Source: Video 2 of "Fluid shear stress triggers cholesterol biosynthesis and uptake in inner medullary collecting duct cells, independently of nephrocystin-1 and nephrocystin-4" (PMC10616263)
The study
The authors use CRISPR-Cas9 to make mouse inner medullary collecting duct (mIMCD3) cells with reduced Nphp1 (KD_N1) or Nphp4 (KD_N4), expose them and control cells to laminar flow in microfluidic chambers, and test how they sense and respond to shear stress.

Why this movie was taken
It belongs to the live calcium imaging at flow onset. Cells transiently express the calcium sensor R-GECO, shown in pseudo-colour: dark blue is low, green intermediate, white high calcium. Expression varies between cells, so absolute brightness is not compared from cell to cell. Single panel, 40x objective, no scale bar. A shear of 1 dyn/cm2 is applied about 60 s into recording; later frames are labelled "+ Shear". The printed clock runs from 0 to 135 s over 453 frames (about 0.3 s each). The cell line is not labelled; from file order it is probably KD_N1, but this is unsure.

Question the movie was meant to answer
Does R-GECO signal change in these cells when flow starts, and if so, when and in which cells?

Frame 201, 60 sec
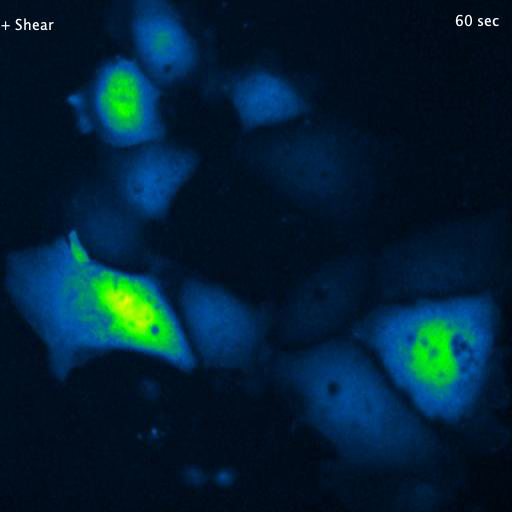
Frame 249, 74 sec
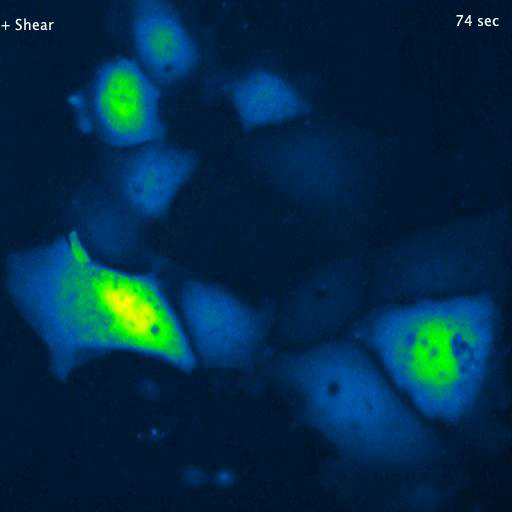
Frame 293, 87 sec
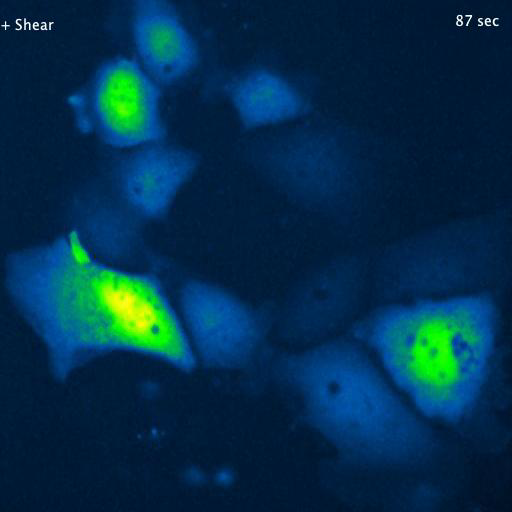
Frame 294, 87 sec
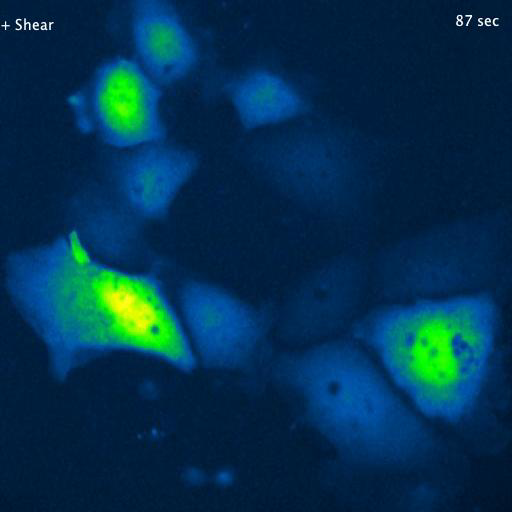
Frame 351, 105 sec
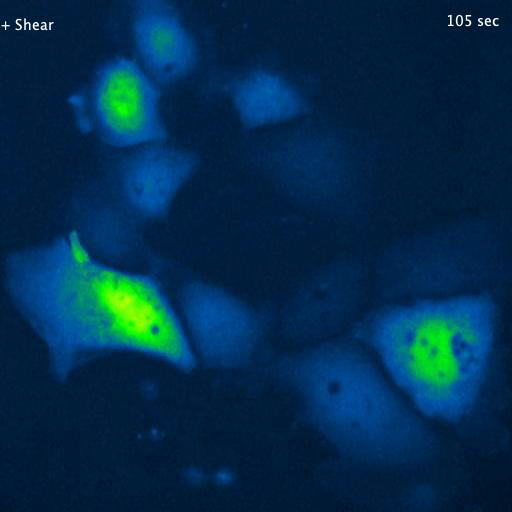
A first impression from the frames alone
A process raises its R-GECO signal alone and slowly, about 10-25 s into flow. Seen: the process brightens along its length between about 69 and 81 s, peaks near 83 s (about 25%, from the notes), is dimming by 89-92 s and is back with the rest by about 95 s. The cell body gains only about 4%, and the outline and the slit beside the process do not change. The process also fails to share the field-wide step at 87 s. Known: cytosolic calcium normally equalises over a few micrometres within a second or so unless entry or release is sustained locally or the neck restricts diffusion. Inference: a 15-20 s local rise implies sustained local entry (for example through stretch-activated or store-operated channels), a restricted compartment, or a real increase in thickness or sensor amount there. A flow-sensing protrusion that is not a cilium would be unexpected in a study centred on ciliary proteins.

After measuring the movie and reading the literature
A sliver beside one cell brightens alone
In one event in one movie, a small bright sliver on the edge of a kidney cell raised its calcium-sensor signal by about a quarter for roughly ten seconds, some 17 seconds after flow began, while the cell beside it barely changed, which suggests the sliver is walled off from that cell but does not show that it senses flow.

What cannot be tested here comes first. No inert marker, membrane stain or no-flow movie exists, so whether the signal is calcium, which cell owns the sliver, and whether flow triggered it are all open. There is one event, in one of three movies.

The event itself is real. A bright sliver on the edge of the brightest cell gains 28%, beginning near 76 s, half-way at 78.4 s, peaking at 84.3 s and over by about 94 s, some sixty times frame noise, with nothing like it before flow. The first reader's 69 s start is too early. Nothing drifts by more than 0.1 px. 'Alone' needs a qualifier: nearby body and field share a small hump of 3-6%.

The reader inferred a process whose local rise must be sustained against diffusion. The pixels favour a barrier instead. The relative rise is nearly the same at tip, middle and base (0.29, 0.28, 0.27), and a flat profile ending at the visible base beats profiles emptying into the cell in 60 of 60 fits, all of the same event. Resting fluorescence dips at the same place. In Video 3, a continuous 40 um tail rose with its body in the main event, by nearly as much and within about 2 s.

Three measurements go the other way. In a second, smaller event that same tail's end rose only 3% against 9% in the body, so a continuous process can be attenuated. The sliver's drop is spread over 5 px, wider than ordinary edges, so some exchange is possible. And 5 of 9 other cell regions peak at 86.7-87.9 s, close to the sliver, while only 2 of 9 have a clear pre-flow transient; a link with flow is neither shown nor excluded.

The best reading is therefore a walled-off compartment: a slip of another cell or a pinched-off fragment (about 55%), or a necked process of this cell (about 30%). Stretch-activated entry is not evidenced. At 3-4.5 um wide it is not a cilium. The lone Video 3 spot that looked similar was debris carried by flow.

The much larger jump at 59.7 s is nearly equal in bright and dim areas, so mostly additive; response times near zero from this movie need background correction, which the authors state they apply.

The paper shows the sliver in Figure 2B unmarked and treats whole cells. Local calcium at adhesions (PMC6685976) and in glial processes is known. Bleaching across the base, with a membrane dye and inert marker, would decide.

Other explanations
1. Real process of this cell behind a narrow neck, with local entry or release: about 30%. For: sits on the cell edge; ring rises later (86.1 s versus 84.3 s); blurred base drop. Against: needs a tight neck at the dark gap, not seen.
2. Open process with sustained mechanosensitive entry: about 4%. For: the Video 3 tail end was attenuated in 1 of 2 events. Against: flat profile in 60 of 60 fits.
3. Thickening, tilt or focus: about 8%. For: single channel; apparent width +1 px. Against: no drift, uniform rise and return.
4. Display or illumination artefact: about 2%. Against: one object only. The 59.7 s jump is field-wide and nearly equal in bright and dim areas (+22 to +26) but is a different event.
5. Primary cilium: about 1%. Against: 3-4.5 um wide.
6. Passing debris: under 1%. Particles do pass in flow, but the sliver is present and fixed from frame 1.

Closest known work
Nearest opened: PMC6685976 (passages): local Piezo1 calcium flickers near adhesions. Same: spatially restricted calcium in a non-neuronal cell. Differs: discrete microdomains by TIRF, no applied flow, molecular proof. Left as new here: only that one whole 14 um sliver on a flow-exposed kidney cell rises uniformly for about 10 s, with ownership and trigger unknown.
PMC10616263 (opened): same movie, whole cells only.
PMC9414478 (opened in passages): filopodia and store-operated entry; calcium averaged per cell.
PMC4660203 (opened in passages): shear, TRPV6 influx and microvilli; no isolated process signal in the passages read.
PMC7334031 (opened, no matching passage): shear and calcium in tubular-cell cilia.
PMC8806189, PMC7721441 (abstracts only): transients confined to glial processes, the same kind of event in other cells without flow.
No searched title or abstract reported this in flow-exposed kidney cells.

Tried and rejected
Nearest-colour inversion gave no output; replaced. Kymograph for tip or base origin: no clear order. Local-event scans: dominated by background jumps, cell edges, passing debris and the clock, so weak for proving absence. My earlier claim that neighbours fire at unrelated times was too strong and is narrowed. My earlier claim that a continuous tail always equalises is narrowed to 1 of 2 events. Video 1 read at every second frame. Bright nuclei exceed the reliable part of the colour map.

